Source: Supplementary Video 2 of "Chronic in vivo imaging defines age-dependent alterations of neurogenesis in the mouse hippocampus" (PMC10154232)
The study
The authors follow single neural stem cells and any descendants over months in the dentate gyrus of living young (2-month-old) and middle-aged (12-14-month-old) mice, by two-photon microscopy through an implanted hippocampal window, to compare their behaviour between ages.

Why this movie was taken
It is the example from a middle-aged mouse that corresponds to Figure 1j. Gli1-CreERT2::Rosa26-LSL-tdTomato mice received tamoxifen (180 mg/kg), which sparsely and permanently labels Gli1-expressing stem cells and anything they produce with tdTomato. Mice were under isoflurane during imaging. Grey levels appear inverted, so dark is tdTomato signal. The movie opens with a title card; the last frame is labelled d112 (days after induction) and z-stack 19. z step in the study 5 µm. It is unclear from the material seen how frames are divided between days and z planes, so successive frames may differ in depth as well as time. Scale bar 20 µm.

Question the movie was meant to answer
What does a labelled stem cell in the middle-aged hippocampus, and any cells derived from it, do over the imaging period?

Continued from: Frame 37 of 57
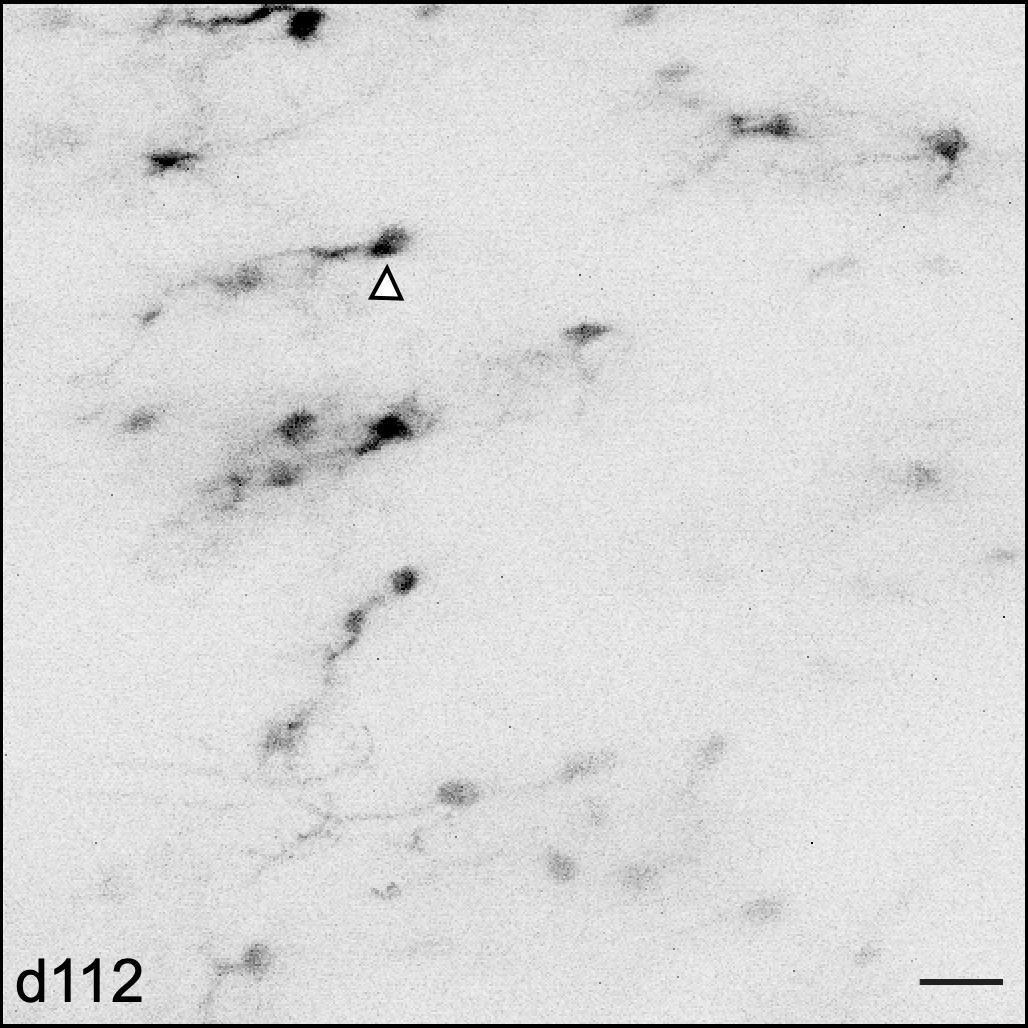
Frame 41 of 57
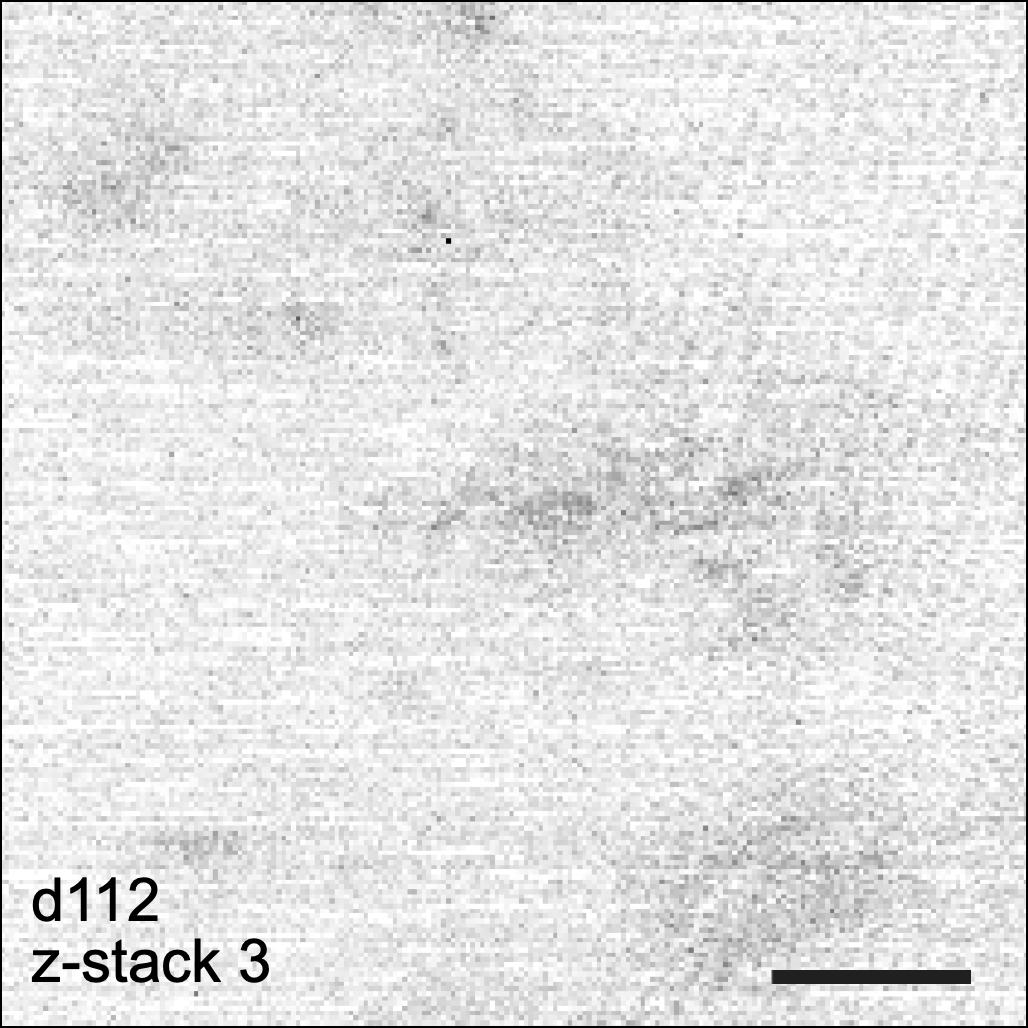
No biological time passes here. The view now enters the day-112 stack around the marked cell, and planes 1 to 3 (about 10 µm) show what are probably the finest endings of its arbor rather than any soma. Diffuse tdTomato signal gradually gathers into short, thin strands by plane 3, in two groups: one roughly 35-40 µm from where its soma lies in the overview, and another within about 20 µm of the soma.

The resemblance to the first planes of day 19 suggests that the cell has kept a branched, tufted radial arbor for three months, as expected of a stem cell that has not differentiated. The outer group lies in line with the overview's paler patch, but on day 19 the weakly labelled second soma lay beneath the same place, more than 40 µm deeper. Shallow branches and a deeper cell probably overlap in the projected view.

Haze near the adjacent labelled neighbours is probably their own fine processes. Whether the strands share one shaft, and how many somata lie beneath, must come from deeper planes.

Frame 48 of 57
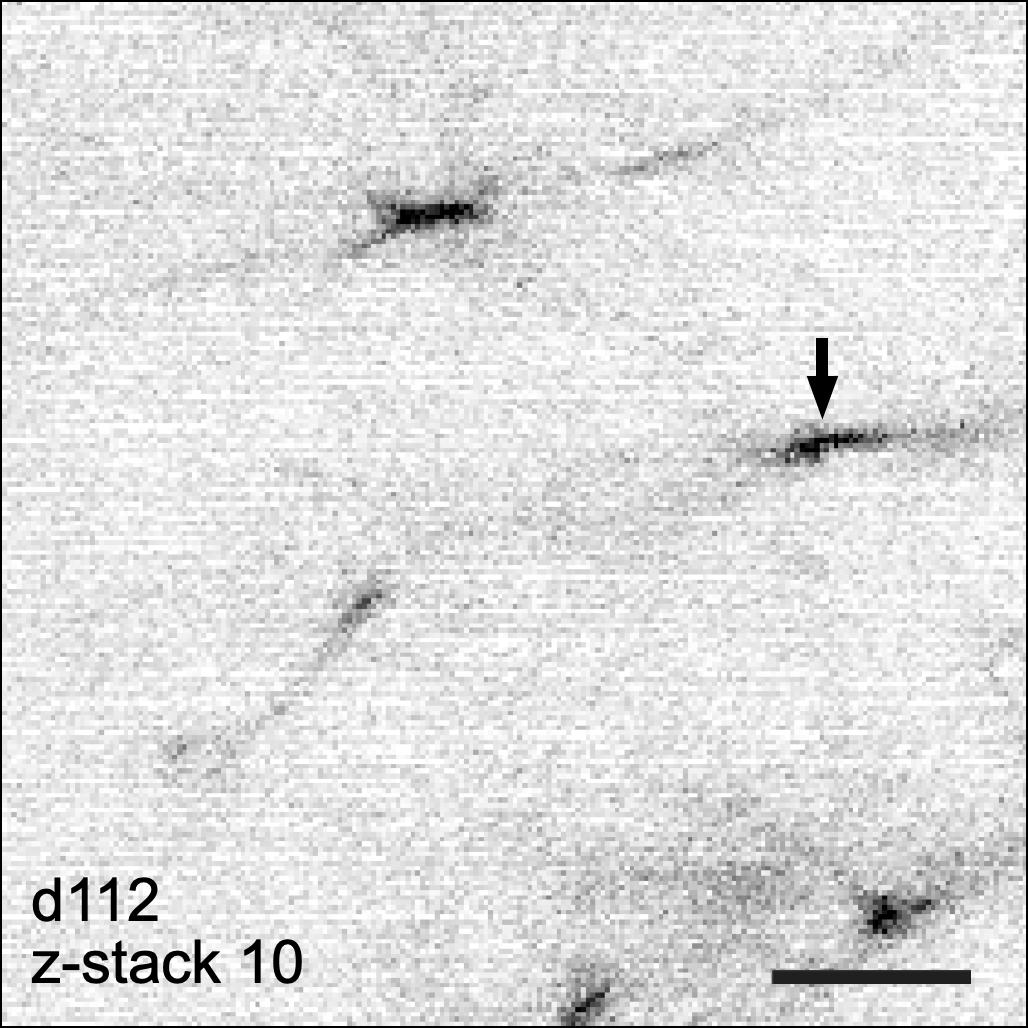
The stem cell still has a single main radial process with finer branches at day 112. No biological time passes; seven 5 µm steps, about 35 µm, follow this architecture inward. The haze of planes 3-5 resolves by plane 7 into an arched strand about 15 µm long and a shorter one, which meet at the dense node marked as the first radial process. By plane 10 the branches have left focus, and the shaft continues as a narrow segment with a faint extension, probably toward the soma.

The same branching pattern as on day 19 supports stable stem cell identity. Only one shaft is resolved, arguing against a separate radial sister here, though tightly apposed shafts remain possible.

A separate strand comes into focus at planes 8-10, about 50 µm beyond the marked node, where the second cell's process lay on day 19. It appears as the marked branches fade, so it probably belongs to that cell rather than to the marked arbor, although its soma is not yet in view.

A neighbour about 45 µm away shows similar convergence onto a dense segment. Whether the marked cell has one soma or two awaits deeper planes.

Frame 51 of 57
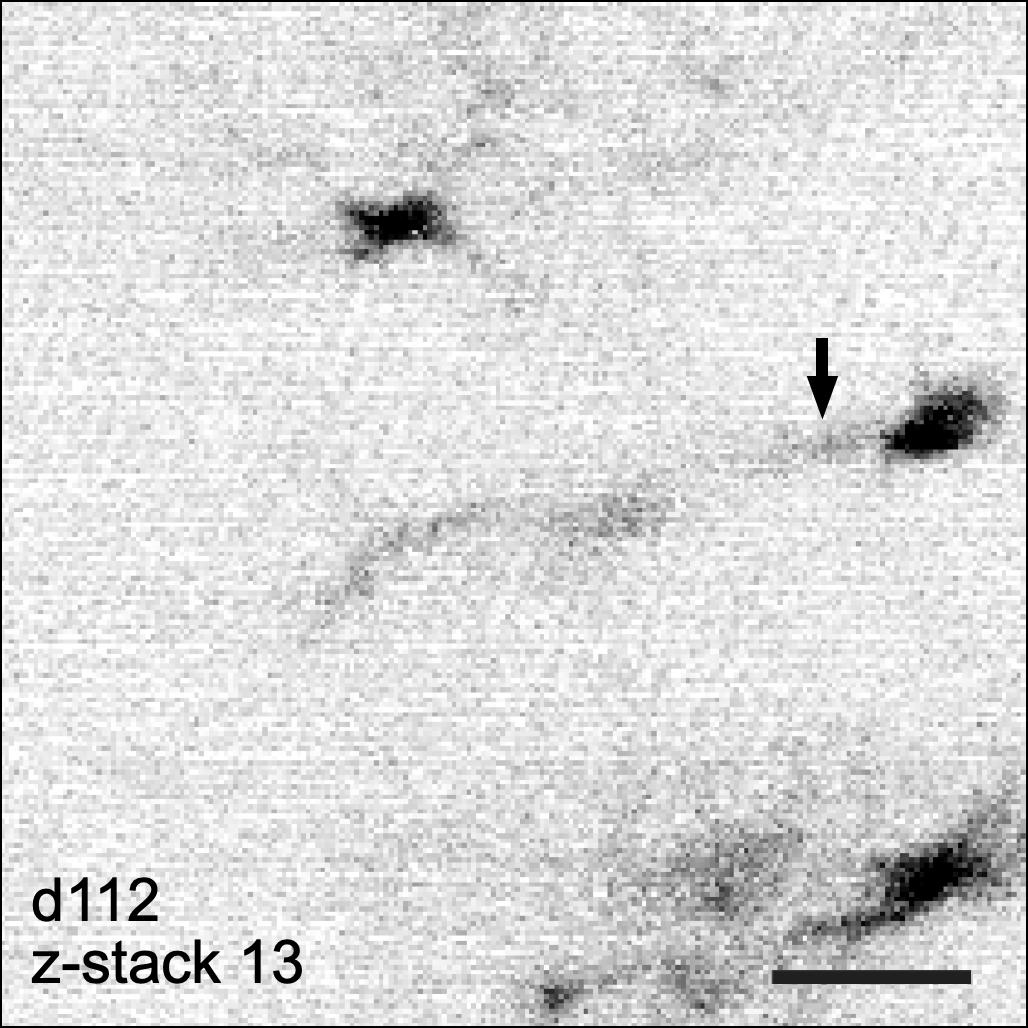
No biological time passes here. Three more planes on day 112 (about 15 µm deeper) follow the marked stem cell's first radial process to its soma. The slanted shaft fades at the marked node while its base widens into a dense body about 11 by 6 µm by plane 13, the same order seen on day 19. Retaining one soma on one main shaft after three months supports a surviving stem cell that has not differentiated. The body shows no gap, though its paler side could hide an apposed daughter.

The separate strand arches down toward a hazy patch about 34 µm from this soma, deeper than the marked node, so it is not one of the cell's distal branches. Its bend, its distance and its depth match the weakly labelled second cell of day 19, which therefore seems to have persisted beside the marked cell. Its presence before day 19 makes it a poor candidate for the progeny lost around day 30.

Two other labelled cells also broaden into somata at these depths. No soma appears where the missing neighbour used to lie.

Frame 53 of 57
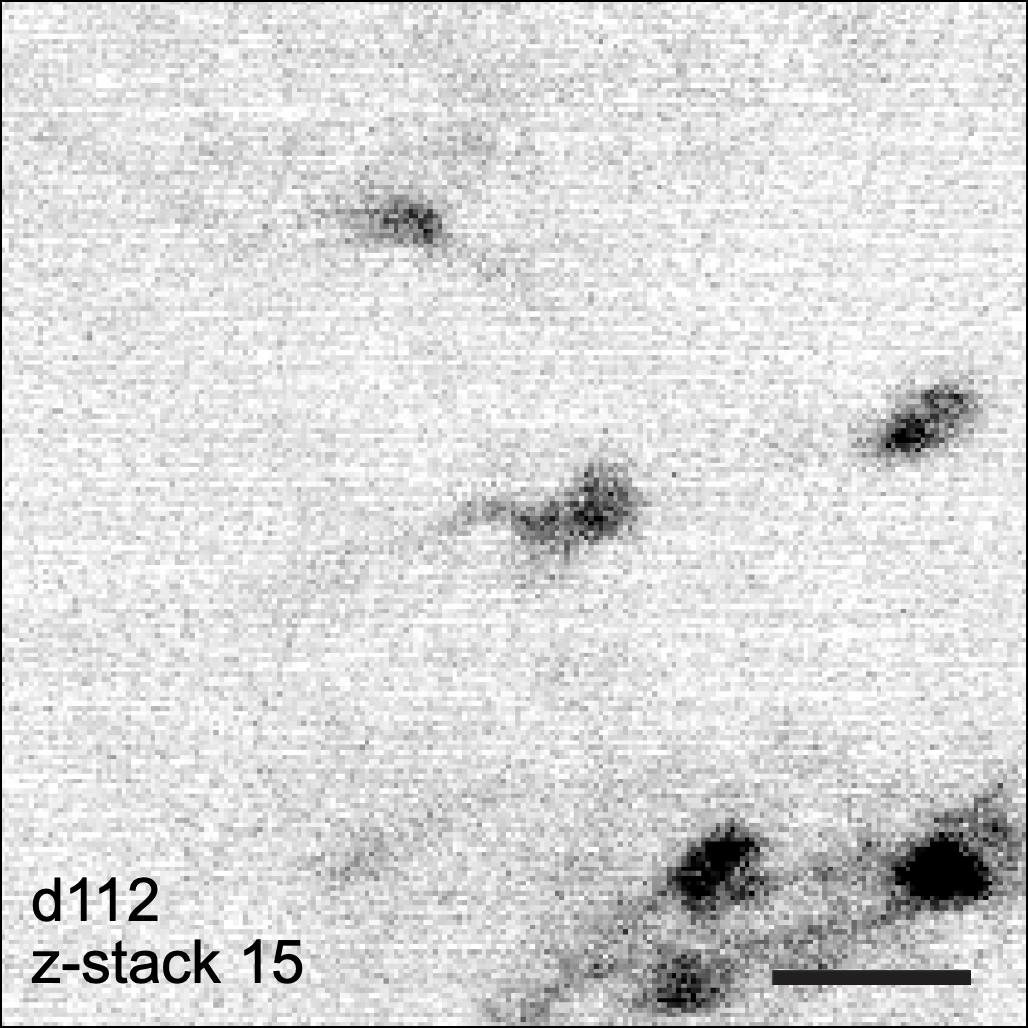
No biological time passes here. Two deeper planes on day 112 (about 10 µm) pass through the marked stem cell's soma, which loses signal without giving way to a second separate body, so it probably remains one cell. By plane 15 it divides into a dense part and a paler, ring-like lobe, with no clear gap between them. This matches the shaft-base overlap seen on day 19, though an apposed daughter is not excluded. Tissue more than about 5 µm beyond the soma, on the side where the presumed daughter lay, is outside this view.

The hazy patch sharpens into a two-lobed soma with its own process, about 35 µm away. It is the same second cell seen at this place and relative depth on day 19, now more strongly labelled, and not the marked cell's branches. Its own process again suggests a long-lived radial cell, though a kinship older than the first images cannot be ruled out.

The missing neighbour's place stays empty while the cells around it come into focus. The close pair reappears, still about 12 µm apart. Such persistence argues against short-lived progenitors and suits resting stem cells or astrocytes.

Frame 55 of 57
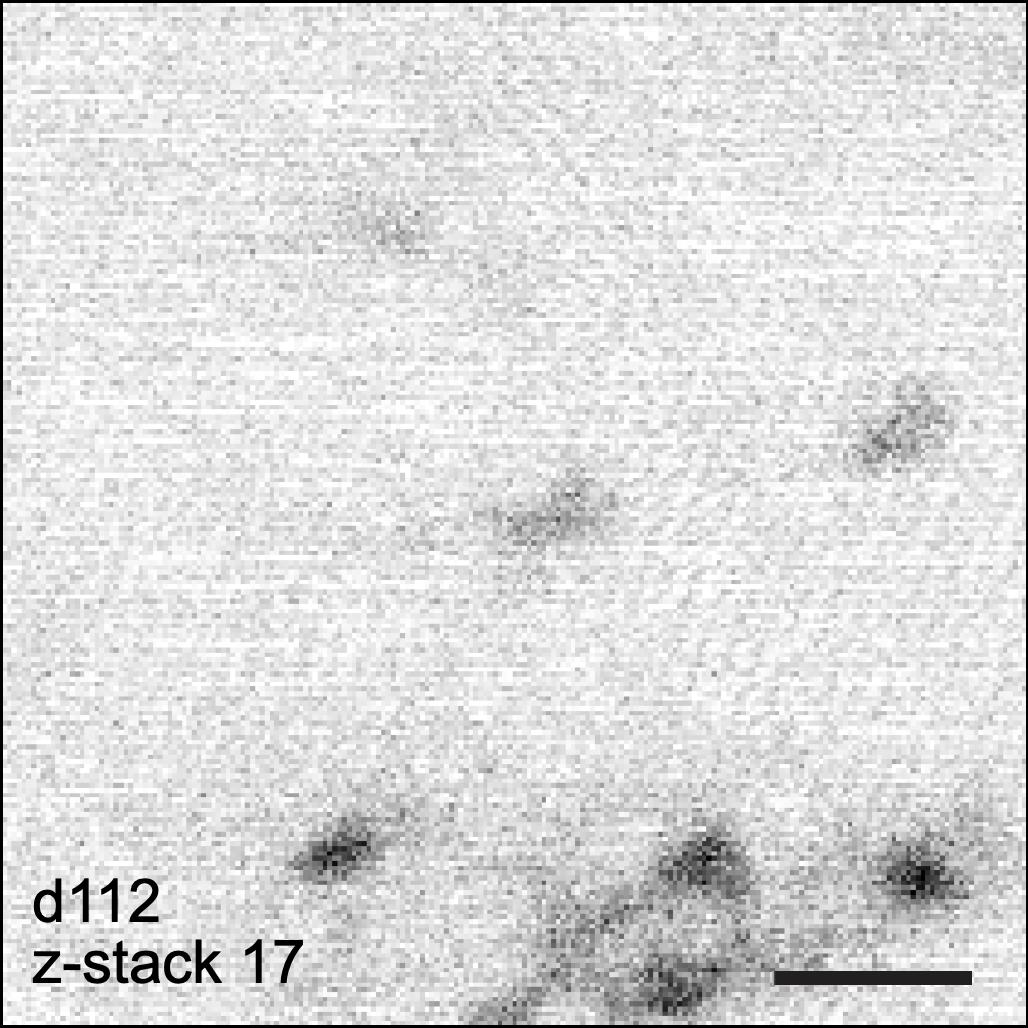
No biological time passes here. Two deeper planes on day 112 (about 10 µm) pass toward the underside of the marked stem cell's soma, and no separate daughter appears below it. The body dims but is still recognisable at plane 17, about 9 by 4 µm, which favours one surviving stem cell, though the strip beyond it, where the presumed daughter lay, is still mostly outside this view. Its two lobes fade roughly together rather than the shaft-side part first, so my match to the day-19 shaft-base overlap looks weaker. Both parts probably lie at similar depth, as in one uneven soma or, less likely, two apposed cells.

A deeper soma, about 9 µm long with a faint extension, sharpens about 37 µm from the close pair. This is probably the small cell seen at similar planes on day 19, so it has persisted for three months. Its distance from the marked cell, about 70 µm, and its early presence argue against a late daughter and suit an independently labelled cell.

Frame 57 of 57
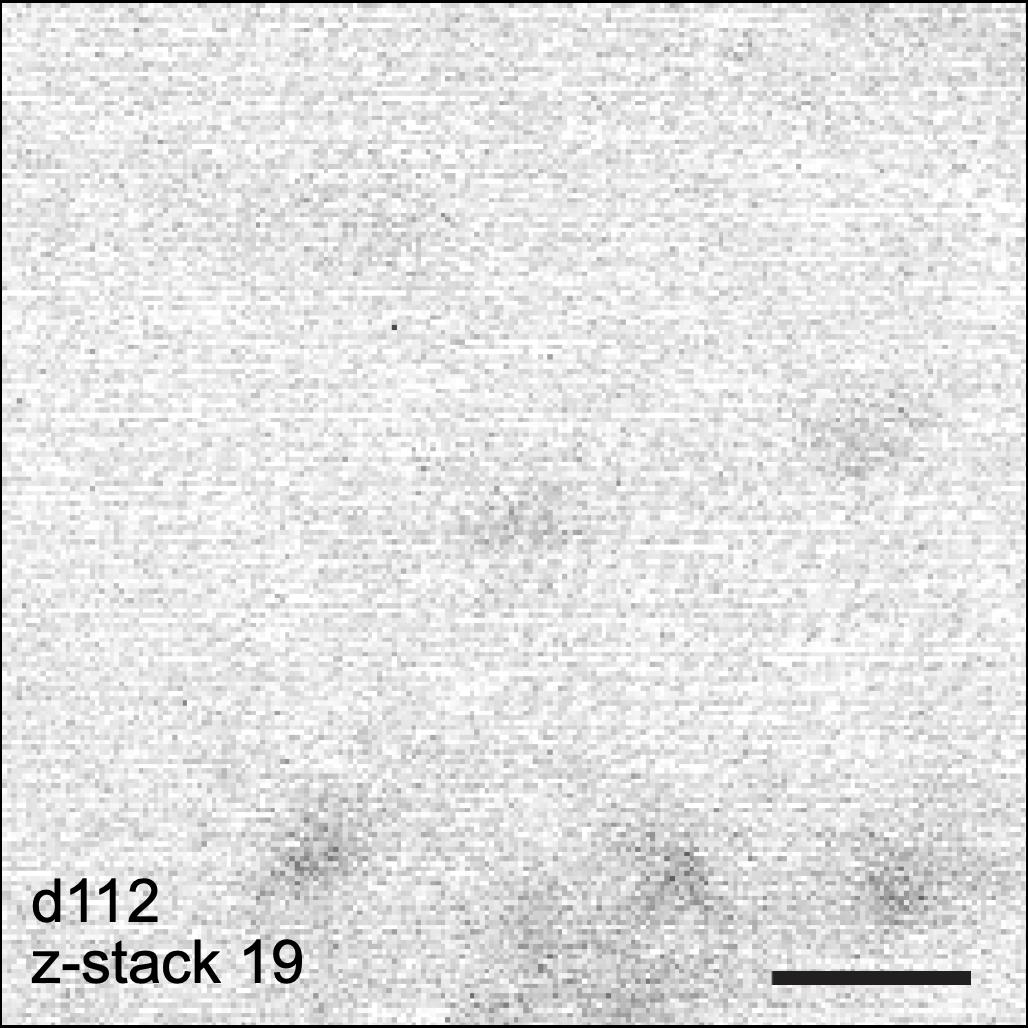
No biological time passes here. Two final planes on day 112 (about 10 µm) leave the marked stem cell's soma behind, and no separate daughter appears beneath it; by plane 19 it is a diffuse blur. The other labelled somata, including the second cell and the close pair, fade with it and no new soma sharpens, so this niche probably holds no deeper labelled progeny within view. The place of the missing neighbour has stayed empty through the whole stack, about 90 µm deep. Focus alone therefore no longer explains its absence; it was probably lost, or less likely moved, between days 38 and 112.

Overall, the movie best supports a middle-aged stem cell that keeps its soma and branched radial process for about 100 days and probably divided at least once, with non-radial progeny visible from about day 22 and lost between days 29 and 31. No labelled descendant is seen maturing into a neuron. That fits a self-maintaining cell with little lasting output. An unresolved apposed sister, a daughter outside the view, or divisions between days 38 and 112 cannot be excluded.

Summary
Radial glia-like stem cells in the dentate gyrus persist by staying mostly quiescent, and in other work their divisions produce progeny that largely die within days and are engulfed by microglia (PMC7044727). One tamoxifen-induced recombination makes tdTomato a permanent, heritable mark, so its signal reports lineage, not current Gli1 activity.

At day 11 the marked cell had a small soma and one process. On days 16-18 faint labelled material extended on the side opposite the process, then shrank. The day-19 stack traced finer branches onto one main shaft and down to a soma with no clearly separate sister. From day 21 a strand, and from day 22 a body about 8 by 6 µm, appeared on the opposite side. The body kept its place until day 29 while the strand changed length and course. By day 30 only two compact spots remained there, and by day 31 these were gone, probably through death and clearance. At days 38 and 112 the cell still had its soma and radial process, and the day-112 stack again showed branches joining one shaft. A second, deeper labelled cell under its branches was present on day 19 and day 112. Most other neighbours also persisted, but the one about 30 µm away was lost from view between days 38 and 112.

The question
Partly answered. The movie clearly shows a middle-aged labelled cell that keeps stem-like morphology for about 100 days (frames 2-7, 36-37), with one resolved main shaft and no clearly separate second soma in either stack (frames 9-25, 39-57). It probably produced at least one short-lived non-radial daughter. The evidence is the soma-sized body of frames 28-33, in the position where the authors' companion movie marks non-radial progeny, and the compact remnants of frame 34. No frame resolves the division, and microglia and death markers are absent. No descendant is seen becoming a neuron. An apposed sister, a daughter outside the view or events during the imaging gap from day 38 to day 112 remain possible, and one cell cannot establish an age difference.

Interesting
1. The presumed daughter stays about 12 µm from the stem cell for at least a week, with a process that reaches 30-40 µm and redirects its tip, before vanishing between days 29 and 31. Progeny may explore the niche before being removed. Confidence is moderate for a daughter, low for its number: the two remnants could be two cells or two fragments. Daily z-stacks with labelled microglia and a caspase reporter would test this.

2. A rounded spot lies about 16 µm from the marked cell on day 25 only, at the end of a faint strand that rose from the stem cell on day 24. It could be a second short-lived daughter or the tip of a process. Confidence is low. Multicolour lineage labelling and imaging every few hours would test kinship.

3. A close pair of labelled somata stays about 12 µm apart from day 19 to day 112. Confidence in their persistence is fairly high, but their identity is uncertain: resting stem cells, astrocytes or sisters. Staining the same tissue afterwards for Sox2, Nestin, S100β and Ki67, with clonal barcodes, could distinguish them.

4. The neighbour about 30 µm away is labelled on every imaging day to day 38, but its place is empty at every depth on day 112, while labelled cells around it remain. Long-lived labelled cells may thus be lost one by one with age. Confidence in its absence is fairly high; whether it died or moved is unknown. Imaging during the gap would show how it went.

